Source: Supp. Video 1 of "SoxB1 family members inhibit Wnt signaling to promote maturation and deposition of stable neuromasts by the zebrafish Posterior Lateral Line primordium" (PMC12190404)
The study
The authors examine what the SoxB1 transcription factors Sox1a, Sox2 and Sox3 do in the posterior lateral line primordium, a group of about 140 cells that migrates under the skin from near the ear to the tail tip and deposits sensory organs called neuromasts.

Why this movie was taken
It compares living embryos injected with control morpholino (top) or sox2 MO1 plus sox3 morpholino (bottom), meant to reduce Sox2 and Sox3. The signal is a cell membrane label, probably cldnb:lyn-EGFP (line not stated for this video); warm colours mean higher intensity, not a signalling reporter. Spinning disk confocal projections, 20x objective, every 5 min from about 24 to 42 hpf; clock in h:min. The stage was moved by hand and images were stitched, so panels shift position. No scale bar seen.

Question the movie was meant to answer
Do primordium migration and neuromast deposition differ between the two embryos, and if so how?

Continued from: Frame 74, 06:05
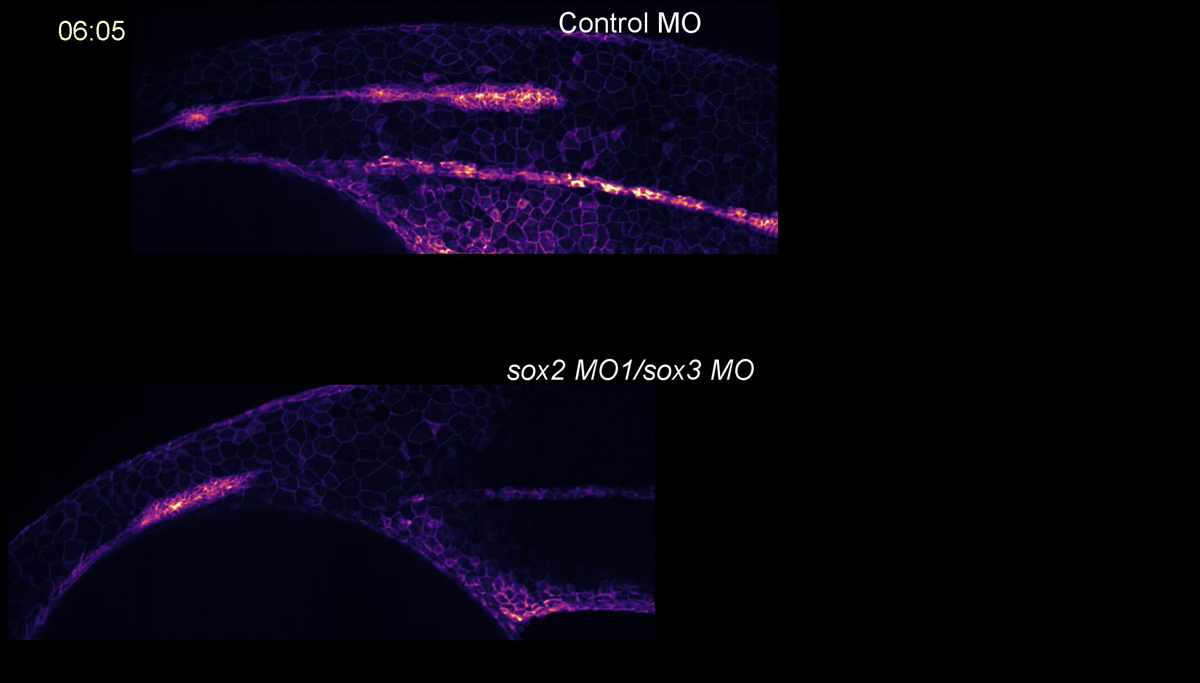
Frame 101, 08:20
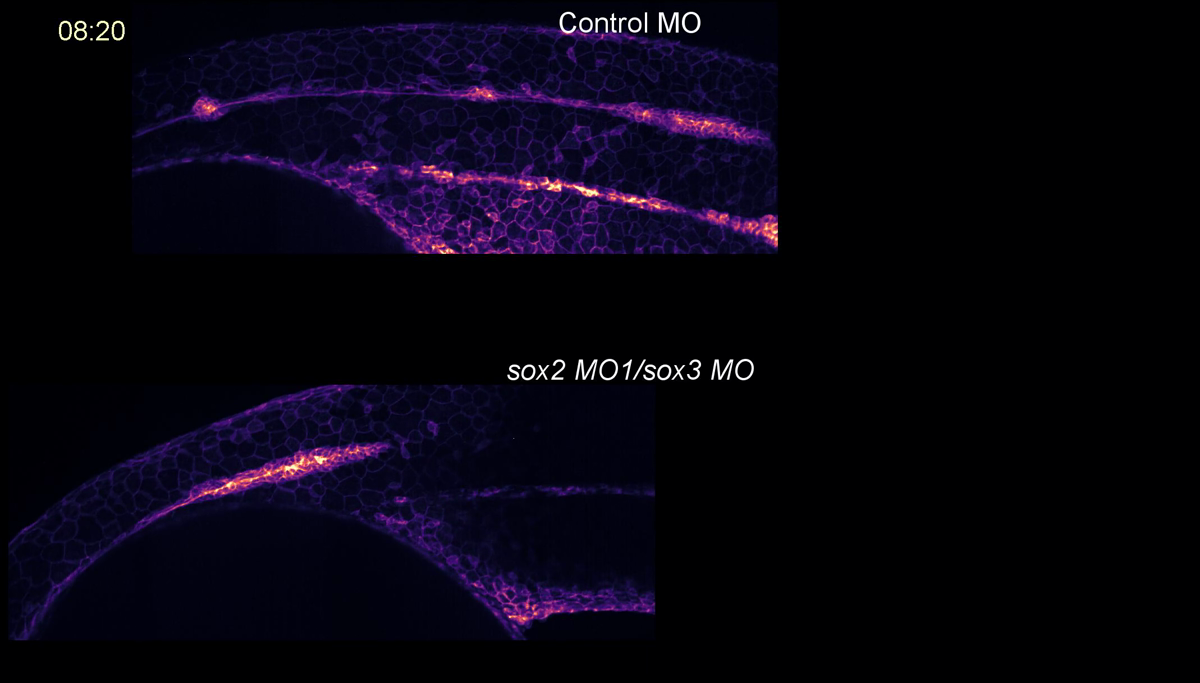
The control embryo is leaving its second cluster behind, probably the second neuromast. Its pace drops from about 70% of the leading tip's speed before 07:10 to a little over a third afterwards, while the tip keeps a steady pace or slightly quickens. The waist thereby becomes a long, thin chain of linking cells, so the separation begun near 05:40 has held. The first cluster, after creeping for hours, comes to rest relative to the skin at about 07:20, completing the first deposition well after the two groups parted. The primordium is now slimmer, with a small bright knot at its narrowed rear, possibly the next rosette.

The morphant primordium migrates steadily, its tip covering about two thirds of the control's distance. Its rear draws out into a long taper, making the group longer and thinner, yet no rosette-like cluster detaches. Migration has therefore recovered more than deposition, consistent with impaired rosette maturation or delayed development.

Earlier notes treated the pronephric tubule as fixed, but in the control its bright patches drift slightly headward relative to skin, probably reflecting the headward collective migration of tubule cells that begins near 29 hpf (PMC3399848).

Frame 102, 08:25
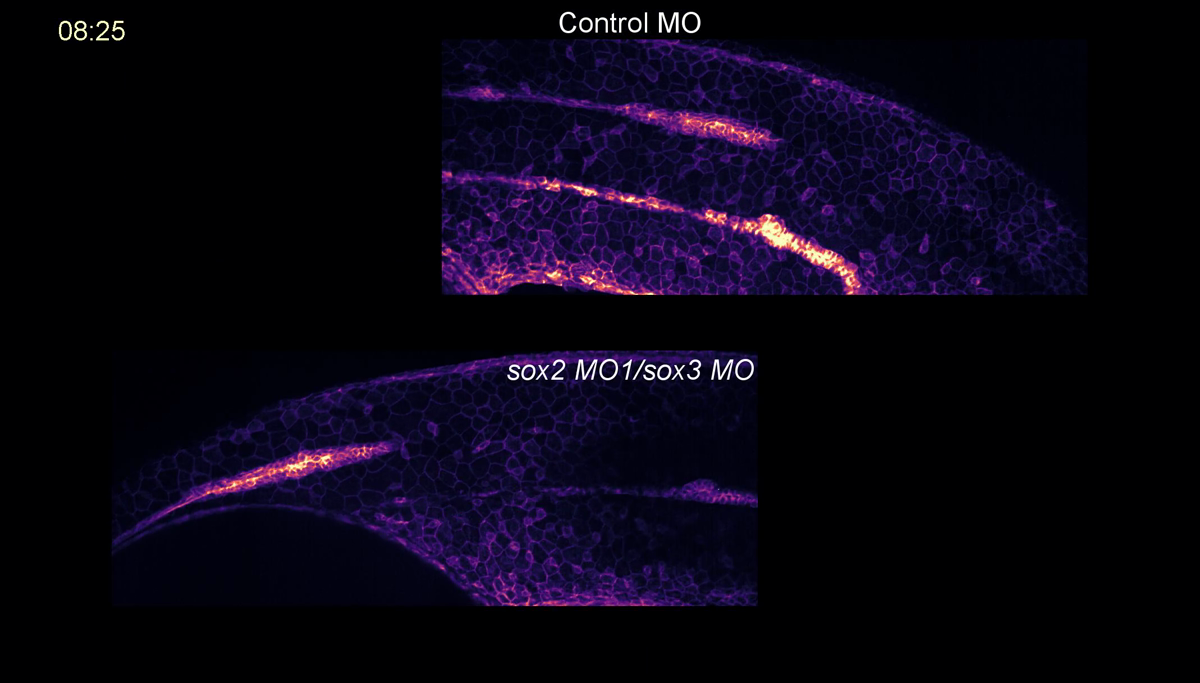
Both groups change little biologically over these five minutes. The newly visible flank was revealed by stage movement. Against skin cells that stay in register, the control primordium remains a slim, tapered group with its tip slightly farther tailward, though the tip was near the field edge before, so the step is not a reliable speed. The probable second neuromast creeps only slightly and stays joined by thin linking cells, supporting its gradual deposition. It looks dimmer and less focused, but its new position near the field edge could explain that.

The morphant primordium edges tailward with its long rear taper intact and no detached rosette. The labelled bulge ahead of it cannot be a neuromast deposited by this primordium, which has not reached it. It sits along the probable pronephric tubule, where the control has a brighter knob before its tubule bends ventrally, probably toward the cloaca. Both may be packed tubule cells or an emerging corpuscle of Stannius, but the label cannot distinguish these.

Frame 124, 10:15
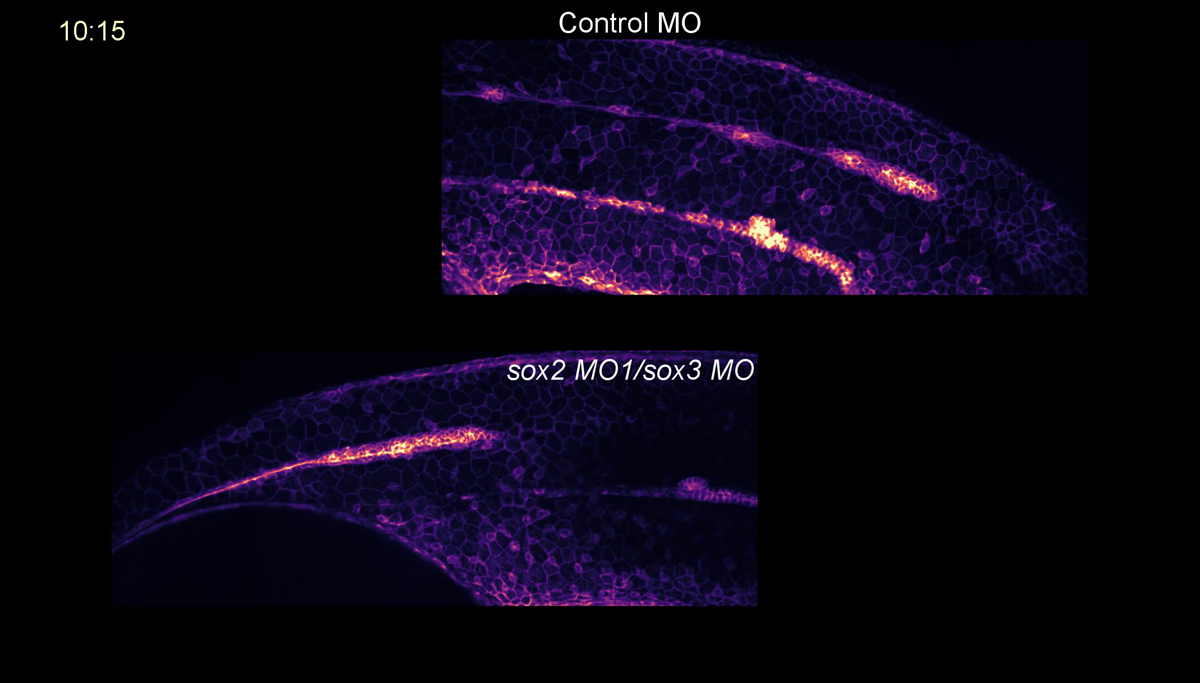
The control primordium has shed a third cluster, probably the next neuromast, which confirms that the knot at its rear was a maturing rosette. The cluster already lags at the start, moving at about 60% of the leading tip's speed, and after about 09:40 falls to roughly a third. The waist therefore stretches into a thin chain of linking cells. Another focus has formed at the rear of the remaining body but still travels with the tip, so rosette renewal continues without a new separation yet. The second neuromast stops by about 08:40 and now hardly moves.

The morphant tip covers about 60% of the control's distance. Its dense body moves as a unit while its taper becomes a thin, continuous strand: trailing cells are left behind, but not as a rosette. This favours a defect in cluster organisation over failed detachment, though delay remains possible. Both tips slow after about 09:40, possibly through a shared influence such as temperature, though nothing here reports it.

The bulges on both pronephric tubules become rounder and more distinct, favouring emerging corpuscles of Stannius, which in other work bulge dorsally from the tubule by 32 hpf (PMC6250424).

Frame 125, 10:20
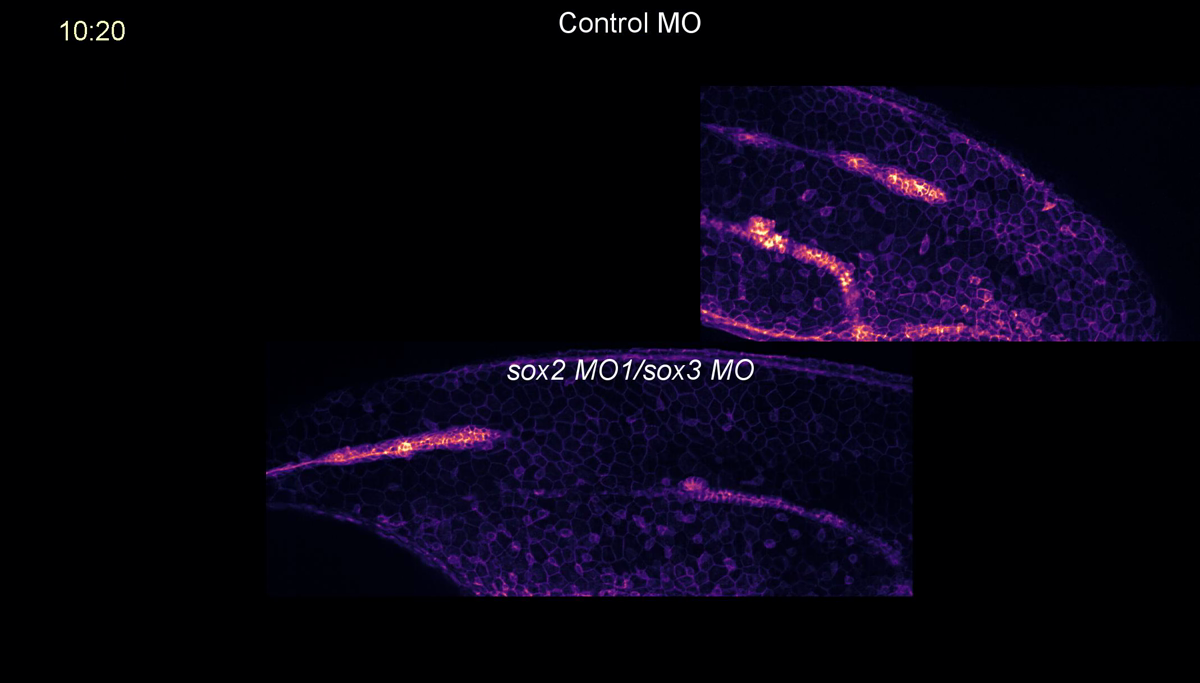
The control primordium keeps migrating tailward as a unit. Against skin cells that stay in register, its tip and rear focus advance by similar small steps while the third cluster barely moves, so the linking chain lengthens. The narrow waist in front of the rear focus does not clearly widen, so this probable next rosette is still being carried along rather than deposited.

The morphant's dense body edges forward only slightly. Its faint tip reaches a little farther, from leader protrusion or a clearer view of thin cells, and no cluster forms along its rear strand.

Stage movement reveals useful anatomy. Both pronephric tubules bend ventrally beyond their bulges, the control's reaching the ventral margin, probably at the cloaca. This supports the bulges being equivalent structures. The control primordium has already passed that level, whereas the morphant's has not reached its bulge. The morphant's bulge also lies farther from the bend, so slower trunk development or different anatomy remains a possible contributor to the lag.

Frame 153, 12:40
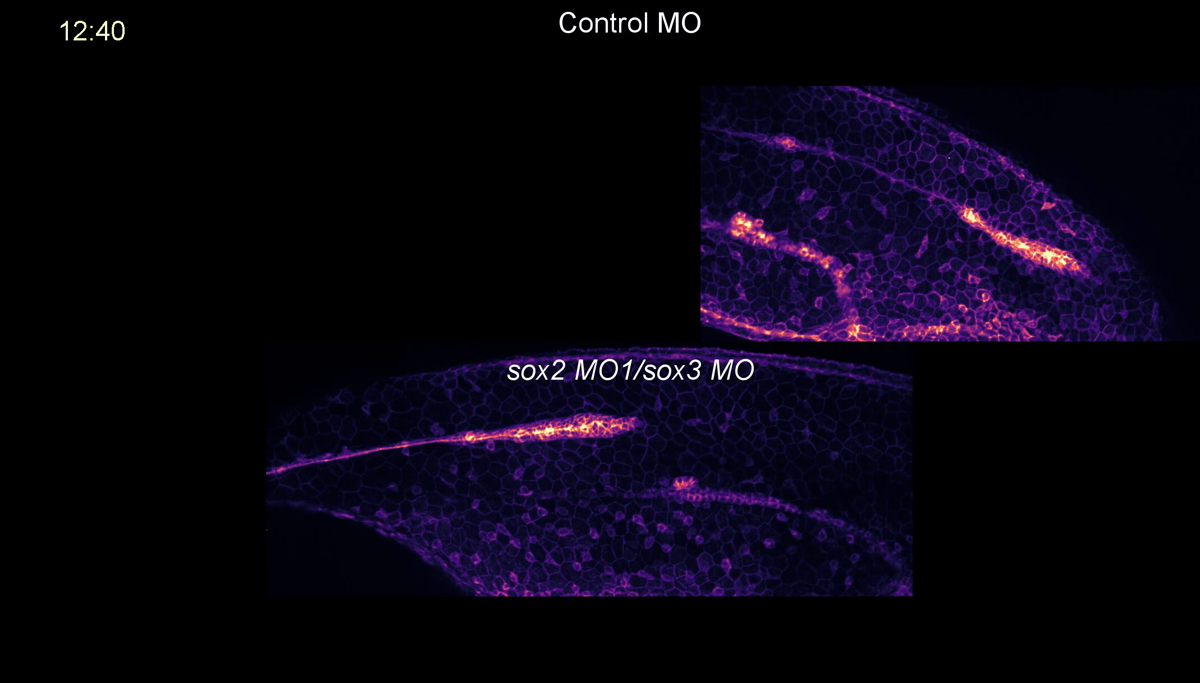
The control primordium has finished laying down its third neuromast and is starting on a fourth. The third cluster glides at about half the leading tip's speed until about 11:05, then almost stops relative to skin, leaving one thin chain of linking cells. The rear focus first nearly keeps pace with the leading tip and the waist ahead of it closes, so the earlier gap was no commitment to separate. After about 11:30 the focus falls to roughly two thirds of the tip's speed and the waist reopens, probably as its cells lose traction, though it remains attached.

The morphant tip now covers about 85% of the control's distance, so the migration difference is narrowing, while the deposition difference is not. A small knot forms at its rear but travels almost at tip speed, leaving only a thin, sparsely beaded strand. It may be a late rosette, so delayed maturation remains as plausible as failed organisation.

Both tubule bulges drift headward relative to skin, supporting collective migration of the tubule cells.

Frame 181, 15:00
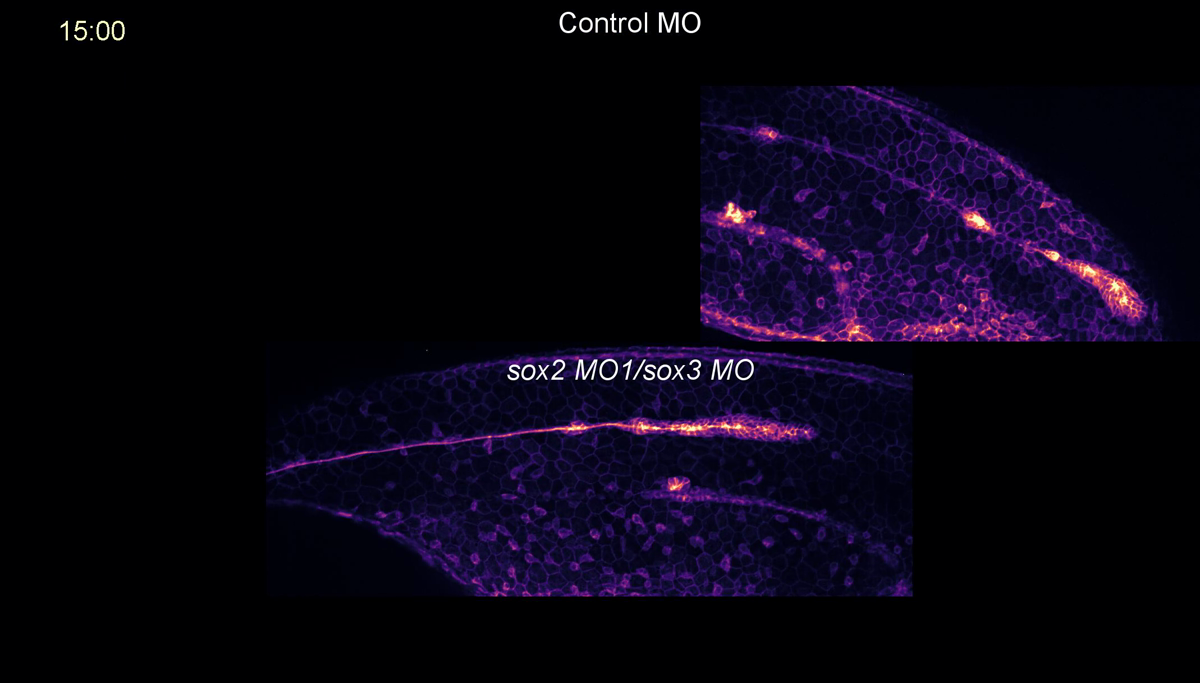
The control primordium has deposited a fourth cluster and is slowing near the tail tip. The cluster creeps until about 13:50, then stops while its linking cells stretch into a chain. Another small rear focus lags behind a neck from about 14:15. The main body becomes blunter, with membranes radiating from a bright centre close to its front, which fits a rosette in the formerly leading region. In other work, the leading zone shrinks near the end of migration and the remainder forms terminal neuromasts. Tail curvature could exaggerate the slowing.

The control's third neuromast, already stopped, slips back toward the head by about one skin-cell width while neighbouring skin stays put, and the fourth starts to do the same. The nearby tubule bulge drifts headward too, so deeper trunk tissue may be shifting under the skin, or the stretched chain may be recoiling.

The morphant tip keeps pace with the control until about 13:25, then covers far more ground as the control slows, so its migratory drive is largely restored. It has passed its tubule bulge. Its rear knot moves at about 60% of tip speed and lags behind a lengthening neck, unlike before, so separation has begun. The knot is small and elongated, without a clear rosette centre, and still moving. This makes failed detachment less likely and fits late, poorly organised clusters, though delay remains possible.

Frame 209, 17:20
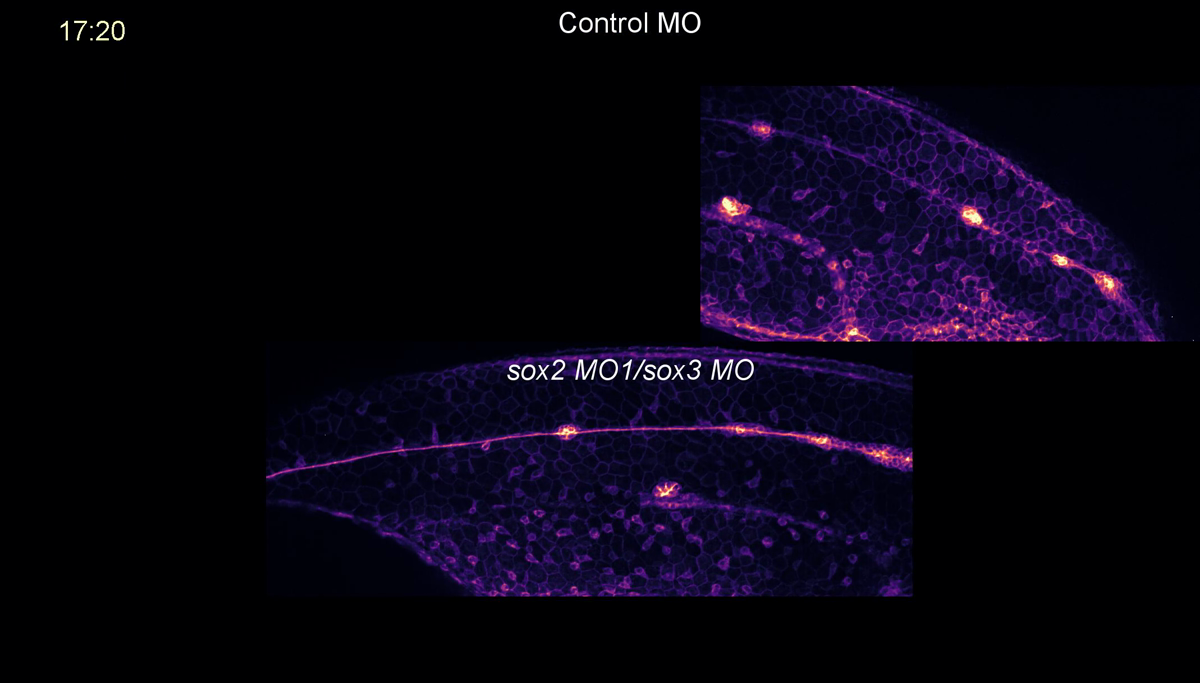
The control primordium is breaking up into closely spaced clusters near the tail tip. Its small rear focus nearly stops, and from about 15:45 the remaining body splits: the rear half settles as a compact cluster while the front half carries on and leaves the field by 17:20. The short spacing fits the known terminal neuromast group, probably formed as the leading zone shrinks. The front rosette was therefore still travelling at 15:00, not yet in its final place.

The morphant has deposited its first clear neuromast. Its rear knot stops soon after 15:00 and rounds up with membranes radiating from a centre, so "poorly organised" no longer holds for it; later it slips slightly headward, like the control's deposited neuromasts. A second focus slows after 16:10, almost pauses near 16:40, then moves on, and a third begins to lag.

Rosette formation and release thus persist. Judged from the start of the yolk extension and the cloaca, the morphant's first clear neuromast lies about level with the control's second or a little beyond, and well short of its third. It settled about 3.3 hours after the leading tip passed that site, about the same as the control's second neuromast. Its late timing therefore largely reflects slow migration, which general delay could also cause. What is lacking is a clear cluster nearer the head, where only the faint trailing focus of 05:00 was seen; that stretch is now out of view.

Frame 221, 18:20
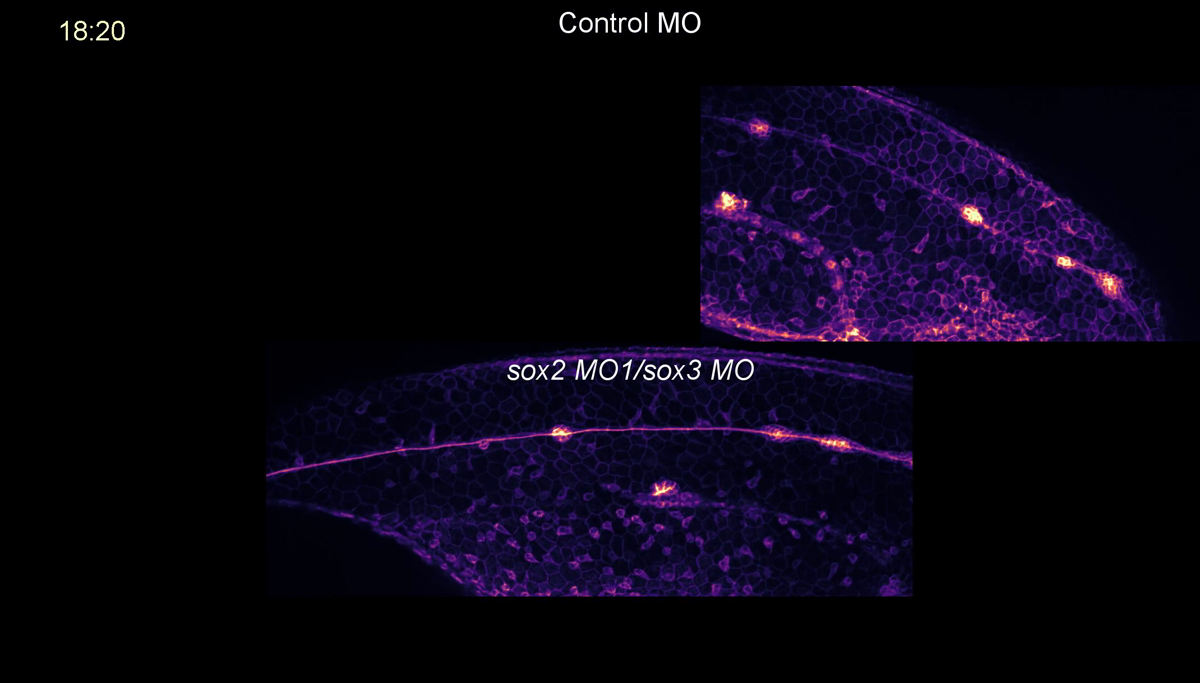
The control line is settling while the morphant is still depositing. The control's last trunk neuromasts hold their places relative to skin, and only its small cluster creeps slightly toward the compact one ahead. Its leading remnant is out of view, so the terminal group's final number is unknown.

The morphant's dense front leaves the field near 18:10, showing that it is still migrating. Behind it, the third focus nearly stops after about 17:30, while the second keeps gliding, slowing gradually, and closes part of the gap. Earlier slowing of the second was therefore not yet deposition, and clusters need not settle strictly from rear to front. The second may still be following chemokine or being pulled by linking cells. It rounds up around a bright centre, while the third remains elongated, perhaps less mature.

The first neuromast slips only slightly headward, and no cluster appears along the visible strand behind it; the stretch over the yolk, where a faint trailing focus was left early on, is out of view. At this clock time, the lasting difference is the lack of a clear cluster along the visible flank headward of the control's second site, with every visible morphant deposit late after initially slow migration, not absent rosettes. That fits Sox2/Sox3 promoting timely migration and early cluster organisation, but one pair cannot exclude general delay or morpholino side effects.

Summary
The primordium migrates tailward while trailing cells form rosettes, lose pace and settle as neuromasts linked by thin cell chains. In other work, a self-made Cxcl12a gradient guides it, and Wnt and FGF signalling pattern it (PMC12190344).

The control group moves fairly steadily. Its probable first cluster separates by 02:35 but rests only at about 07:20; a second separates from about 05:40, a third by 10:15 and a fourth after 11:30. New foci keep appearing at the rear. From about 15:45 it splits into closely spaced clusters near the tail tip, fitting the known terminal group.

The morphant group stays cohesive and directed but nearly stalls from about 01:30 to 02:40; then its tip extends, and the body follows from about 03:45. It speeds up, reaching about 85% of the control's pace by 12:40 and exceeding it as the control slows. It leaves one faint trailing focus over the yolk near 05:00, then a thin strand, until a rear knot separates before 15:00 and settles soon after. Two more foci follow; by 18:20 one is nearly still, the other gliding slowly.

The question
Both differ. Morphant migration is slow early (01:25, 02:40, 05:00) but largely recovers by 12:40–15:00. At 06:05 the control has left one cluster and is separating a second, and at 10:20 it has separated a third, while the morphant has no rosette-like cluster behind it. The morphant's first clear neuromast lies about level with the control's second, or slightly beyond, and settles more than six hours later. Yet each settles about 3.3 hours after its leading tip passed the site, so slow migration explains most of that lateness. The more specific difference is that no clear cluster forms in view headward of this site. Rosette formation and release are not absent.

The movie answers this clearly for these two embryos, but only partly in general. A second pair from the same study also shows a lagging morphant primordium over the yolk. Slower development, incomplete knockdown or morpholino side effects remain possible, both leading remnants leave view, and the faint early focus cannot be followed after 08:20.

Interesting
1. Clusters separate, then glide and brake over two to five hours, the control's first longest. Deposition may be gradual loss of traction or chemokine response, or clusters may be towed. After stopping, deposited neuromasts in both embryos slip back headward, by up to one or two skin-cell widths, while skin stays put. Recoil of the linking chain or movement of deeper trunk tissue could do this. The motions are clear, their causes guesses. Laser-cut the linking cells, or image a Cxcr4b/Ackr3b signalling reporter.

2. Both tubule bulges round up and drift headward while the tubule behind them dims. They are probably corpuscles of Stannius leaving the tubule, which in other work bulge dorsally by 32 hpf and are extruded by apical constriction (PMC6250424; moderate to high confidence). Test with *stc1* staining and tubule-specific lineage tracing. Depth changes could contribute to the dimming.

3. Small, strongly labelled cells dot the skin, conspicuous over the morphant's yolk extension at 10:20 and 18:20 but sparse at 00:00. They may be emerging ionocytes (low to moderate confidence). Similar cells are scattered in this control's skin and numerous in the control of the second pair, so they are not a morphant effect. Count them at matched sites using *foxi3a* or ATPase markers.

